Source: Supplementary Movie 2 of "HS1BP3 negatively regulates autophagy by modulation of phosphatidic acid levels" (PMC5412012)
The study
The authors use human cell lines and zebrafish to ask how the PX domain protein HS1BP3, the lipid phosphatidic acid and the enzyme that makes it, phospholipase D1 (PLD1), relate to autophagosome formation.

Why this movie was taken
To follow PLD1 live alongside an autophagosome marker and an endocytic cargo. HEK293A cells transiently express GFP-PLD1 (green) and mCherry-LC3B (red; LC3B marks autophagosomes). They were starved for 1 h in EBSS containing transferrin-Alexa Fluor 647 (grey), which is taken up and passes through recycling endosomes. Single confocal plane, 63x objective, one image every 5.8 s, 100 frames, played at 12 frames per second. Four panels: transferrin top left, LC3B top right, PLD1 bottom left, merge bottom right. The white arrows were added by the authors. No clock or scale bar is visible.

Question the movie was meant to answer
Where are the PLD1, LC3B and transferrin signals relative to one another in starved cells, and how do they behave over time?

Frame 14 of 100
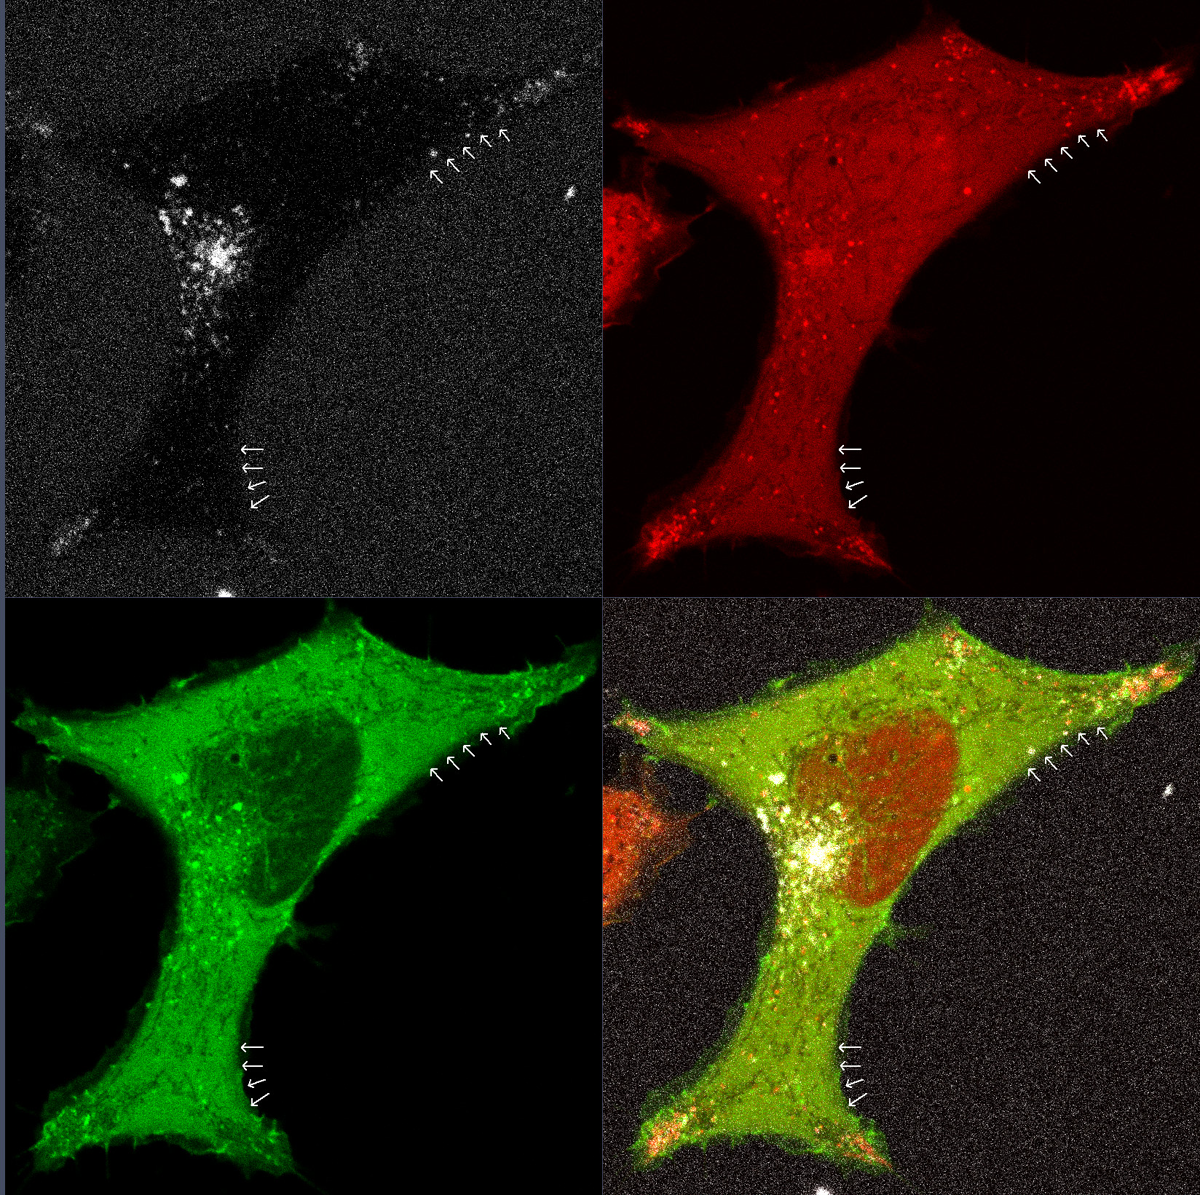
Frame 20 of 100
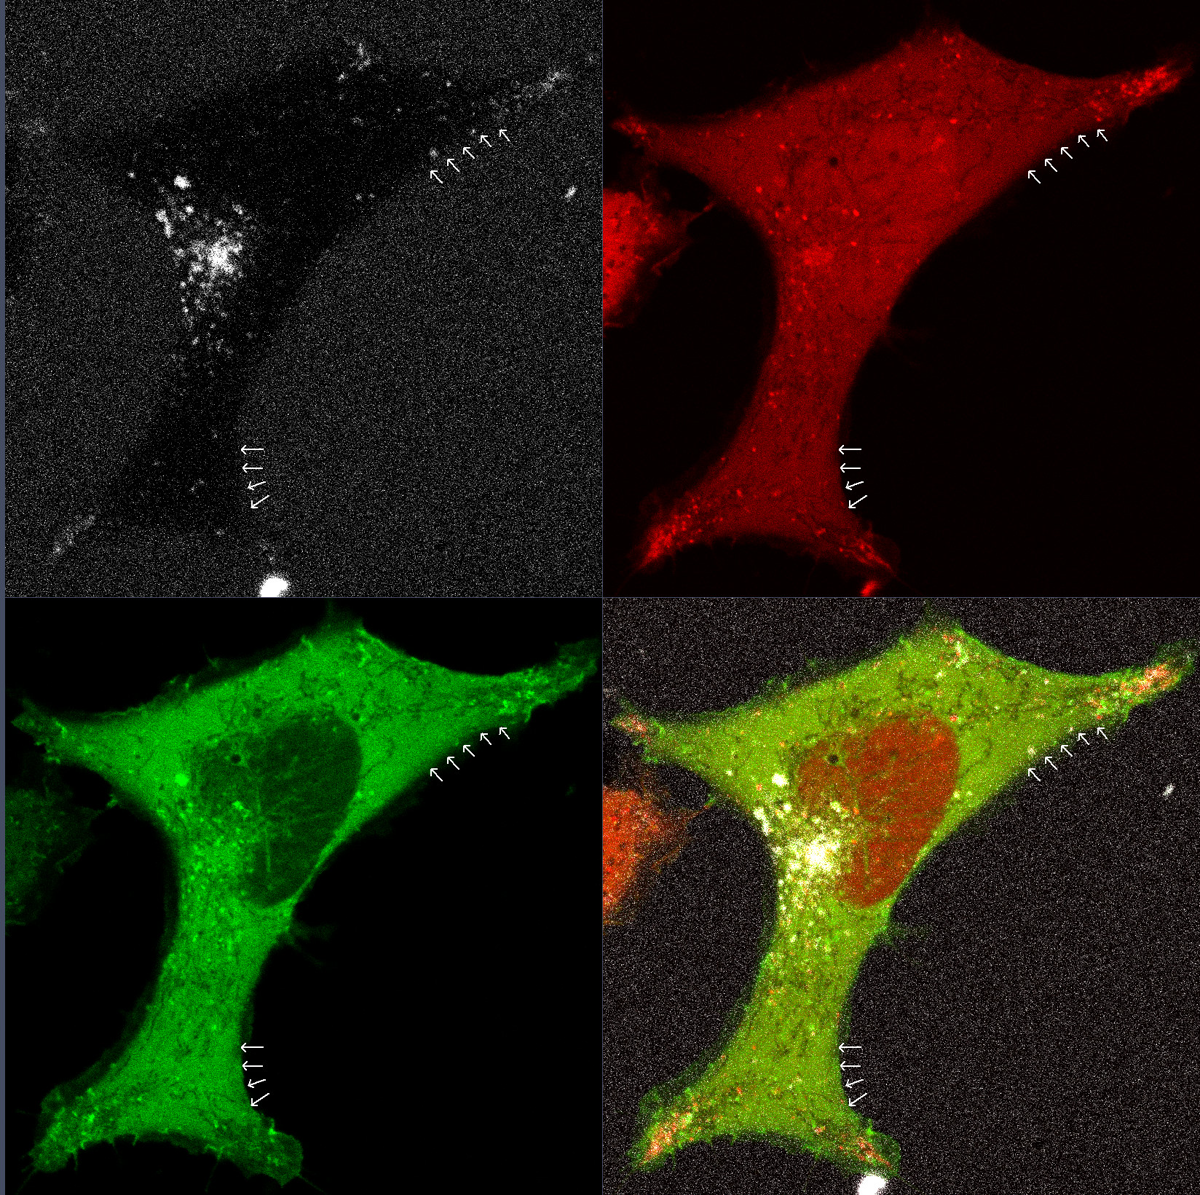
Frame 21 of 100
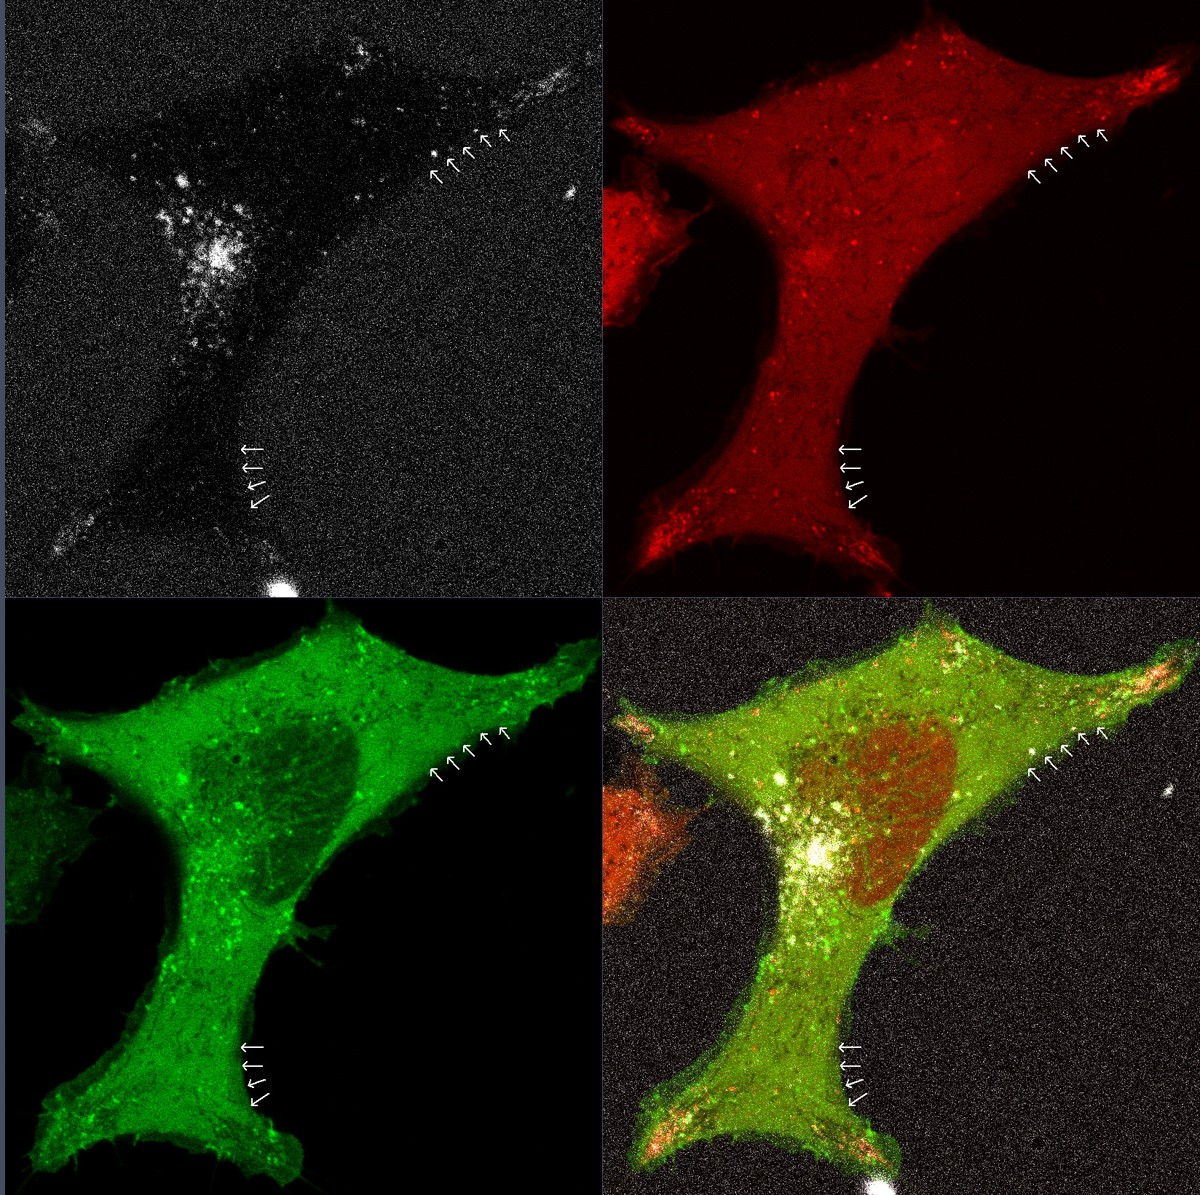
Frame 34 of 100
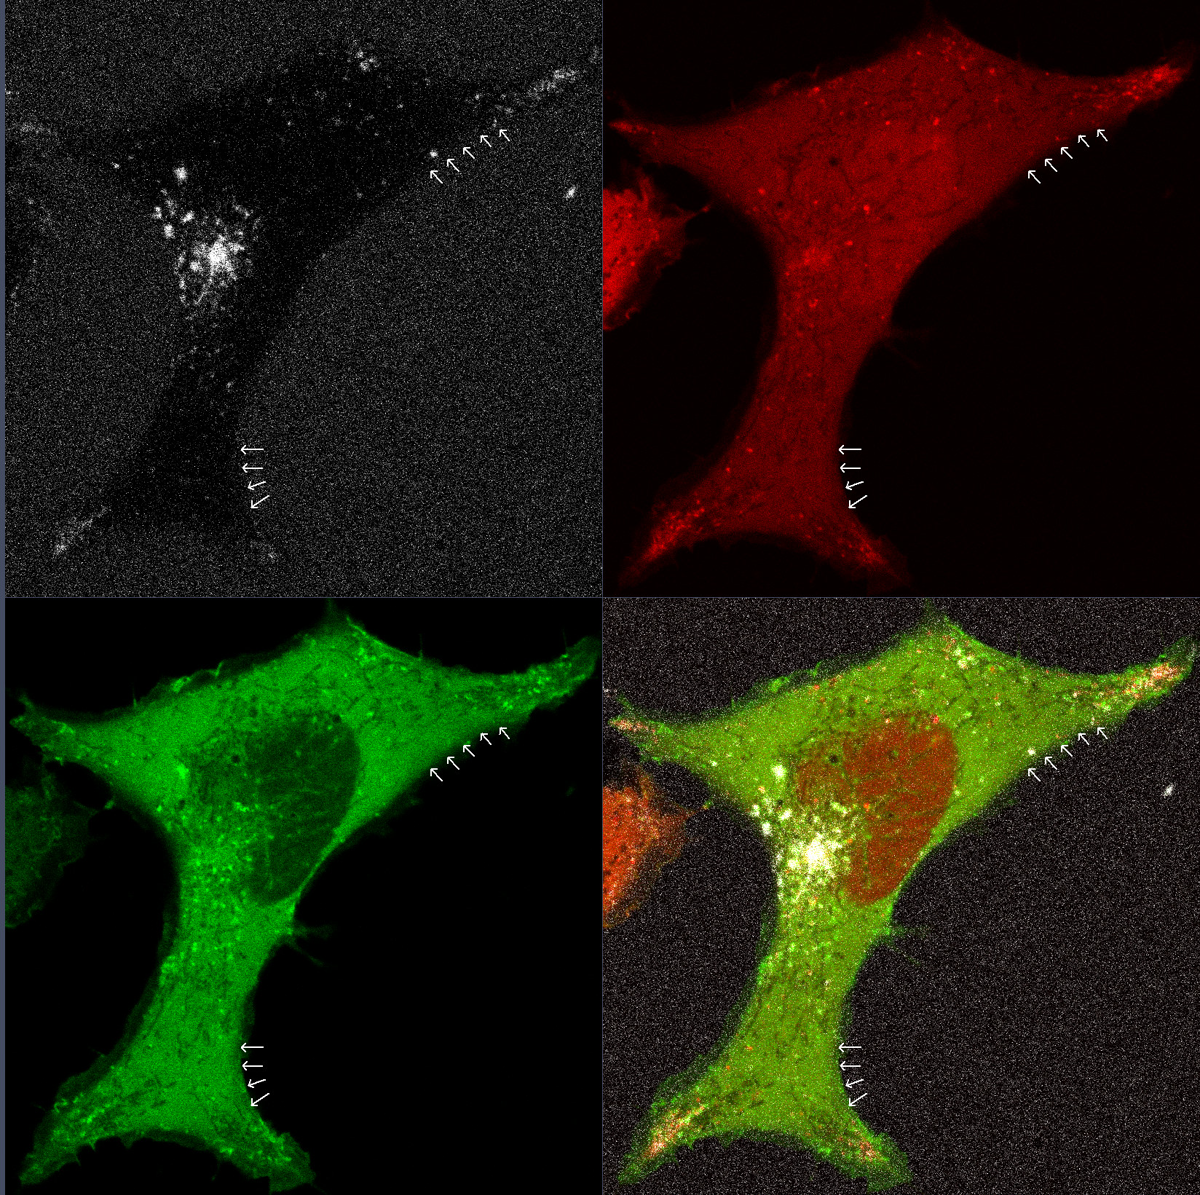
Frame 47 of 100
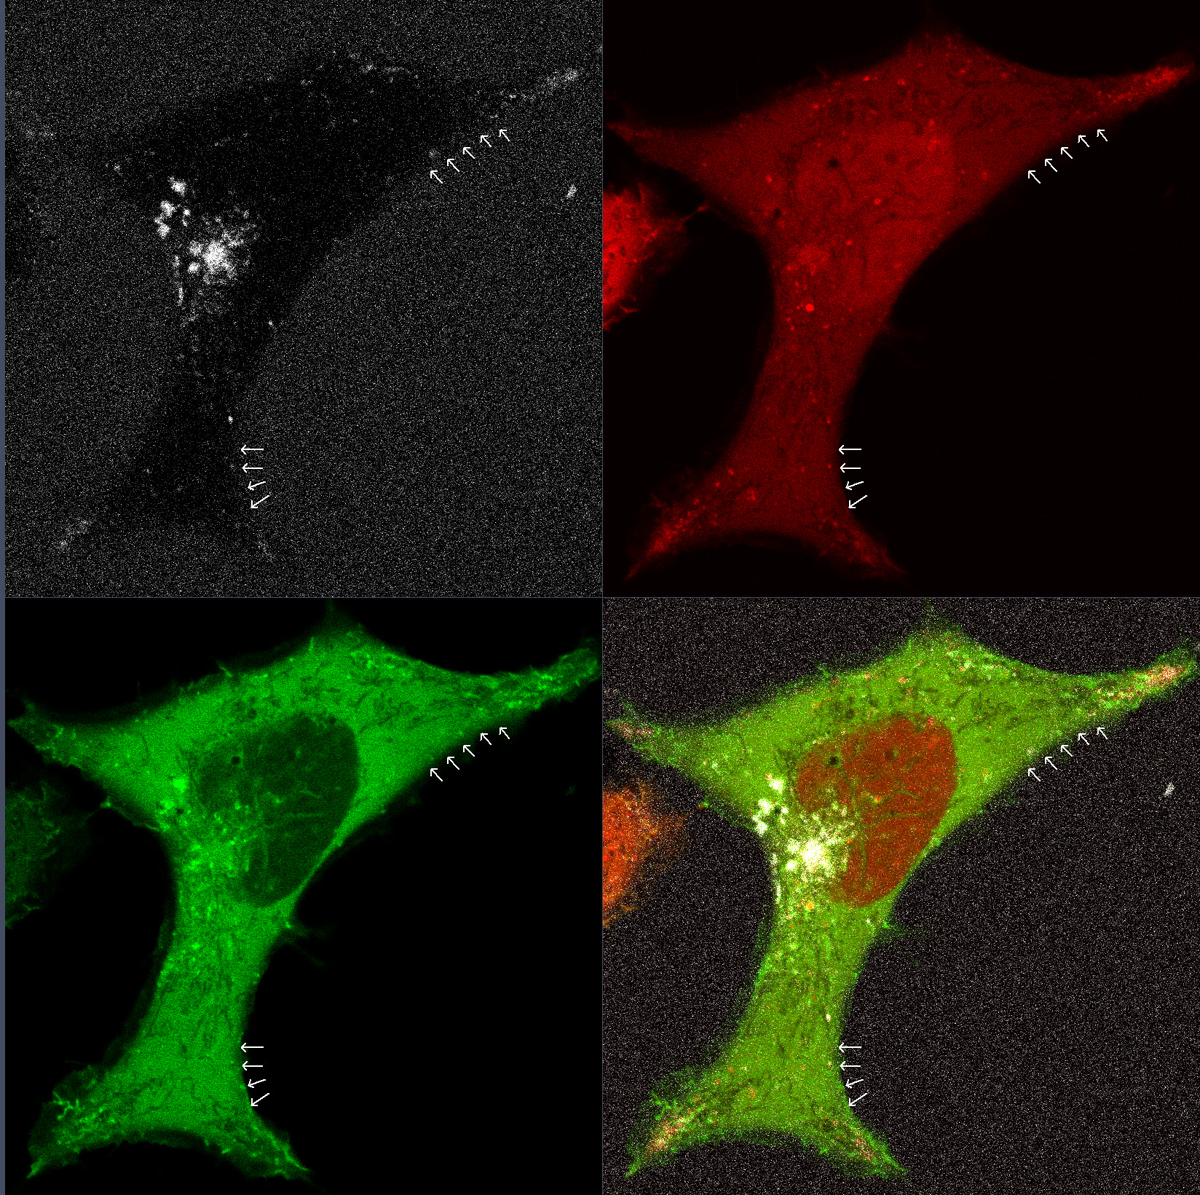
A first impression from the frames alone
PLD1 trails the transferrin and LC3B signals on two structures moving in different directions. Seen (earlier tracking): transferrin and LC3B coincide in most frames, with a PLD1 spot about one spot width behind, on the upper run for its early and middle part and on the lower run for most of its length. Because the offset follows the direction of travel at two places, a fixed channel misalignment is unlikely. Inference: PLD1 may occupy one end of a polarised organelle, such as an autophagic membrane still joined to an endosome, or a vesicle being towed. That would place phosphatidic acid production at a local site rather than over the whole membrane. PLD1 activity is not measured, and only two structures were followed.

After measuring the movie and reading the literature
A green-tagged protein rides behind some moving carriers
In one starved human cell, some small moving carriers that hold both transferrin and the autophagy marker LC3B have a patch of a green-tagged protein about a third of a micrometre behind them, and the paper's own figure suggests that this protein is HS1BP3 and not PLD1 as the caption says.

First, what could not be tested: simultaneous capture, beads, a second cell and an actin probe are all missing, and the sister movies gave one usable carrier each. Everything below comes from one cell.

Two small carriers slide along the concave margins of a starved HEK293A cell. Each holds transferrin and LC3B together. The green protein is behind them: 2.9 px on the upper path (23 of 24 frames) and 3.1 px on the lower (20 of 20), about a third of a micrometre. Green under the transferrin/LC3B body drops below the cytosol level and rises behind it, as if the body excludes cytosol and a separate patch follows.

Could the microscope make this? A fixed shift is 0.4-0.8 px and does not turn with the path. A delay would have to exceed one whole frame, yet the delay measured over all spots is at most about 0.15 frame, and green matches best in the same frame. Several checks do lean towards some delay: a slight lag at cell edges, a weak link with speed on the upper path, and a gap that closes when the lower carrier nearly stops. I think they add to the offset and do not explain it.

It is not general. Of 107 moving segments, 27 had a coherent green patch: 13 trailing, 11 level, 3 leading; time-shifted controls gave about one trailing each. A stricter set gave 12 of 17 trailing, four of them the arrowed carriers.

The first reader's meaning fails at the protein's name. Supplementary Fig. 5c shows this cell labelled GFP-HS1BP3, and the cell of the 'HS1BP3' movie labelled GFP-PLD1. The diffuse pattern fits HS1BP3 (Fig. 3e) better than punctate PLD1 (Fig. 6a). Movies or figure rows were swapped, probably the movies; the frame interval, and so the speeds, may be wrong too. Local phosphatidic acid production cannot be read from this movie.

The paper passages read report co-positive structures, proximity and apparent fusion, not an order. The nearest published case is LC3 vesicles driven by actin comet tails through JMY, about six times faster. HS1BP3 binds cortactin, but that link did not change autophagy in another cell line. A towed second vesicle is equally open.

Verdict: the trailing patch is there on the arrowed pair and on some other carriers; its name is probably HS1BP3; its cause is untested.

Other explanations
1. Channel time delay (about 0.12 as full cause). For: a general green lag, transferrin-to-green -0.09 frame [-0.17,-0.02], LC3B-to-green -0.15 [-0.23,-0.06]; taking green as reference, the fastest spots (2.5-5 px/frame) have LC3B ahead by 1.2 px; edge motion correlates slightly more at green lag +1 than -1 in four of four regions; upper-carrier offset correlates with speed at 0.36, slope 1.3 frames; the gap closes on near-stopping. Debris centroids differ between transferrin and LC3B by up to about 5 px in a frame, and green was too faint to time. Against: the measured delay gives at most 0.3-0.5 px at these speeds, while 3 px needs 1.1-1.6 frames; lag 0 gives the best green peak; lower-carrier correlation with speed is 0.03 and 0.14 among trailers; moving carriers at zero offset have only slightly lower speed (1.4 vs 1.6 px/frame). Sister movies stop at the same scan line in all channels; the same scan mode for this movie is assumed.
2. Fixed misalignment (under 0.05): 0.4-0.8 px and does not turn with the path.
3. Chance neighbours (under 0.05 for the arrowed pair; some of the other segments may be chance): controls give about 1 trailing segment each against 13, and lean towards leading.
4. Two tethered or following vesicles (about 0.35): not separable from one polarised organelle here.
5. Actin-tail link through cortactin, if green is HS1BP3 (about 0.15): direction fits; no actin marker, and motion is far slower than published LC3/JMY comets.
6. Exclusion wake in diffuse green (about 0.1): explains the dip, not a spot above cytosol for 20 frames.

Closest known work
PMC6314544 (opened at passages) is nearest: in starved U2OS cells JMY/LC3 vesicles move on polarised actin comet tails at 0.29 um/s, needing Arp2/3. Same: a starved-cell LC3 carrier with something trailing. Differs: actin and JMY, transferrin not mentioned in the passages read, about six times faster. Left as new: the rear position of the green protein (probably HS1BP3) on transferrin+LC3B carriers in one cell.
PMC13399123 (opened at passages): HS1BP3 binds the cortactin SH3 domain and sits on recycling endosomes; the cortactin link did not alter autophagy in gastric cancer cells, which weakens the actin idea. No trailing patch in the passages read.
PMC10916877 (abstract opening only): PLD1 and phosphatidic acid at secretory vesicle fusion; different organelle.
PMC5896254 (abstract only): RAB11A compartment as autophagosome platform; explains transferrin/LC3 overlap, not the rear patch.
PMC3098849 (abstract only): actin gives motile force to early endosomes.
PMC5412012 (source): co-positivity, proximity and apparent fusion only.

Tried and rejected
Fixed channel shift by tile-wise cross-correlation; green frame lags -2 to +3; regression of offset on velocity over all spots (found a small real lag); edge-motion synchrony (weak, slightly for a delay); debris as a timing check (inconclusive: debris saturated, cut by the panel edge, green too faint); truncated last frames of the sister movies; time-shifted controls. The first automated list was truncated in output and mixed weak peaks; it was replaced by checks, whose cut-offs differ, so both counts are given. Literature searching was limited to seven queries in open papers.

